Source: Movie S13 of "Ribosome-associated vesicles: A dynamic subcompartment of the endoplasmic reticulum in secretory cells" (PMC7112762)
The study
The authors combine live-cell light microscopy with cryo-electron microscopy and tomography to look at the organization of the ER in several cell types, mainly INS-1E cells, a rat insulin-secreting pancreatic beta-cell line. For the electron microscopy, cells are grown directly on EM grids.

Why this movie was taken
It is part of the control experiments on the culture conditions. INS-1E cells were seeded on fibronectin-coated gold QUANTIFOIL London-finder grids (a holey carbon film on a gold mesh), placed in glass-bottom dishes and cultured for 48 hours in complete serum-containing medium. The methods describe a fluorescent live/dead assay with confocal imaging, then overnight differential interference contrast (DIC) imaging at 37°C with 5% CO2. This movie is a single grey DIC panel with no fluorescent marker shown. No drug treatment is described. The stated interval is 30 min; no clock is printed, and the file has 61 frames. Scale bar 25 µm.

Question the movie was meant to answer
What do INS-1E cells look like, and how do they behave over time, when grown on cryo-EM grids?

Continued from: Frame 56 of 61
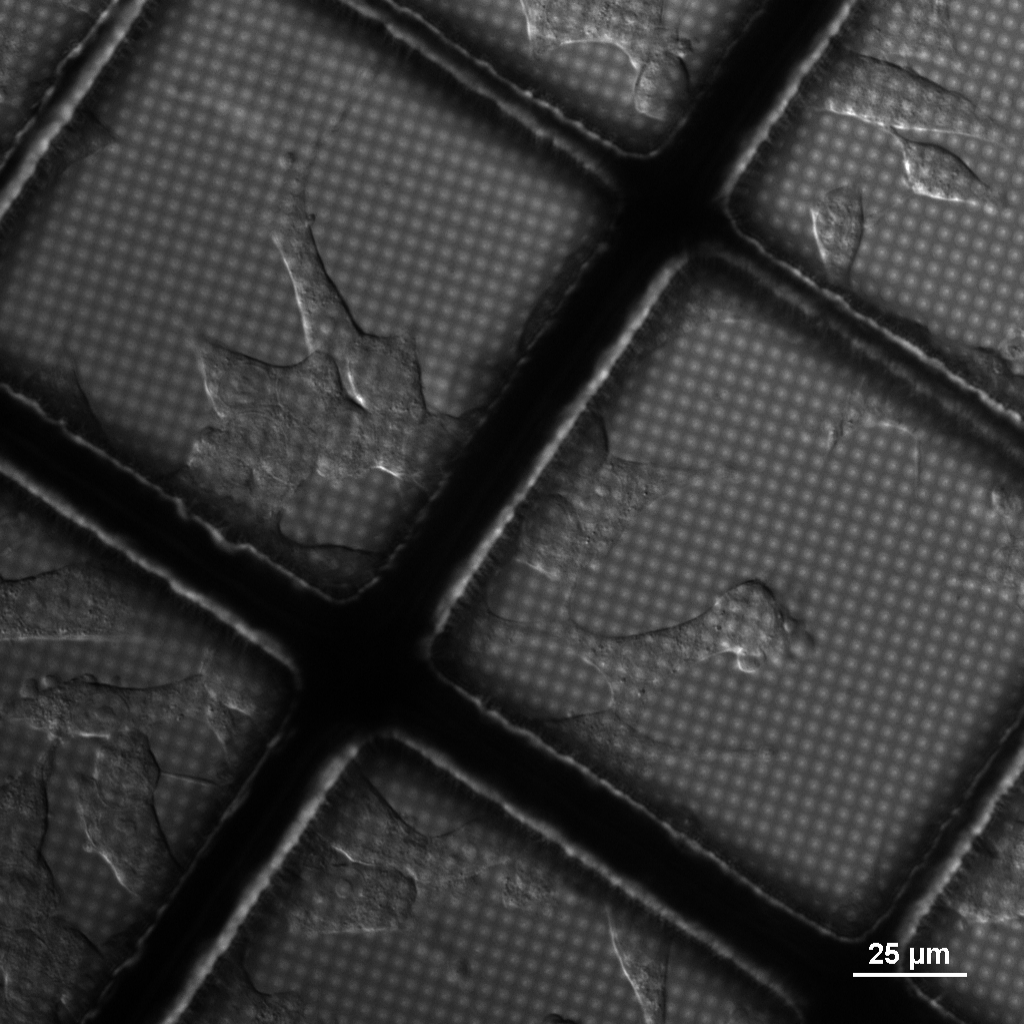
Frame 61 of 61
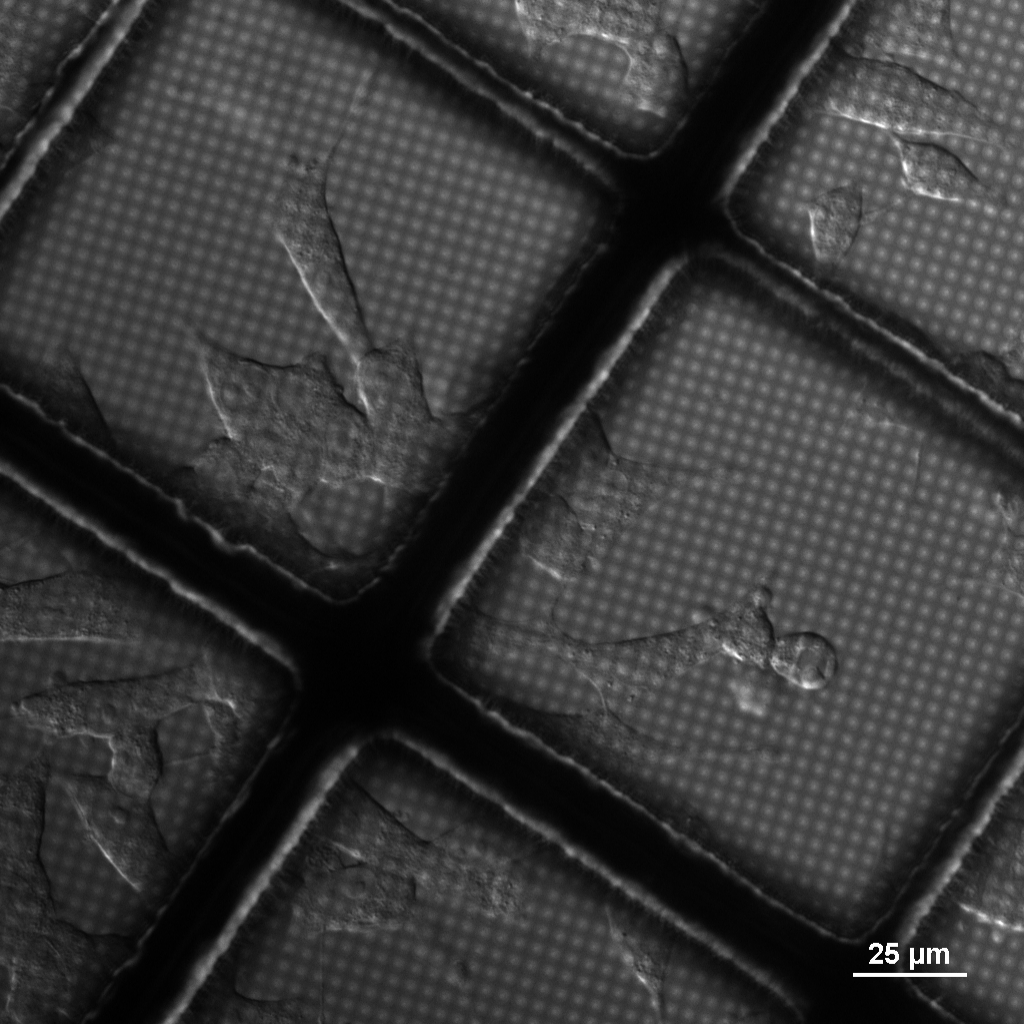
The contracted cell in the sparse square is tearing itself into two unequal parts and may be failing. Over about 2.5 h its head draws into a blunt lobe with a bleb at its tip; within the next half hour the lobe lies on another side and contains granular cytoplasm, then pinches at a narrow neck and rounds into a sphere some 14 µm wide, while the spread base stays attached. Because the lobe carries cytoplasm, and by the end a smooth rounded inclusion that could be a nucleus or vacuole, it is more than an empty membrane bleb. A blurred, bright body appears beside it only at the end, perhaps a fragment lifted off the film. Apoptotic or necrotic ballooning would fit, but without a death marker strong contraction that squeezes most of the cell into one lobe remains possible.

Elsewhere the cells look active. In the largest patch, the wedge's cytoplasm moves outward, widening its far end and thinning its root, so migration away from the sheet has resumed. In the crowded square, the cell that stretched to the corner stays spread, with small blebs at its rear, while the cell beneath it narrows into a compact body.

Over about 30 h at the stated interval, most cells stay attached and motile, with one possible death and no clear division.

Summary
INS-1E cells remain an adherent, constantly rearranging cell layer on the fibronectin-coated film. Their behaviour fits actin-driven spreading opposed by actomyosin contraction, with adhesions setting which edges hold; no molecule was labelled, so this mechanism is inferred. Times assume the stated 30 min interval.

At the start, cells are thin and broadly spread. By about 7.5 h, the largest patch has drawn back from its margins and opened windows of film, while an isolated cell in the sparse square has crawled up to a flat neighbour. That cell releases its tail abruptly between about 14 and 14.5 h, retracting some 30 µm, and stays joined to the neighbour. The largest patch repeatedly merges, contracts and flattens; one of its cells extends a wedge by about 23.5 h and is moving outward, still linked to the patch, at 30 h. Blebbing comes and goes in several cells, and two of them spread again. The released cell blebs repeatedly, draws its free end back by about 27.5 h, and by 30 h has squeezed out a sphere some 14 µm wide, possibly cell death.

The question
The movie answers this partly. It shows clearly that INS-1E cells on grids are flat, granular and often in contact (frame 1), and that most stay attached while they crawl, reshape and exchange contacts (frames 16, 32, 48 and 61). Bleb clusters appear in frames 32 and 48, and one cell may be dying in frame 61, so survival is general but perhaps not complete.

I saw no clear division, and the cells that rounded up spread again as single cells (frames 16 to 24 and 42 to 48), so the movie does not demonstrate proliferation. DIC cannot show ER organization, insulin secretion or membrane integrity. Without a matching recording on glass to compare, it also cannot show that the grid leaves behaviour unchanged; the separate live/dead assay bears on viability.

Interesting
First, many cells look more compact and sharply edged in frames 48–61 than in frame 1. Part of this is imaging: contrast of the bare film's holes also rises by about a fifth, much as fine contrast does in the largest patch. The retraction from film is real, but I am unsure that contractility rises overall. Compare unilluminated grids and glass, measuring cell area and phospho-myosin.

Second, blebbing is not a reliable sign of death here. One cell loses blebs 7–8 µm wide and flattens within a few hours, and another blebs for about 12 h before stretching some 20 µm in about 1 h, yet a third ends as a necked sphere. In human embryonic stem cells, dynamic and apoptotic blebs differ in retraction rate and caspase activation (PMC6414319), but single blebs come and go too fast for 30 min sampling. I am confident of the recoveries and unsure of the death. Image every few seconds with annexin V, a caspase reporter and propidium iodide, with or without myosin inhibition.

Third, cells often keep attachments beside grid bars while square centres stay largely bare. Stiffer or better-coated borders might favour adhesion, but seeding or chance could explain it; my confidence is low. Map positions across many squares from seeding onward, varying film stiffness and imaging labelled fibronectin and paxillin.

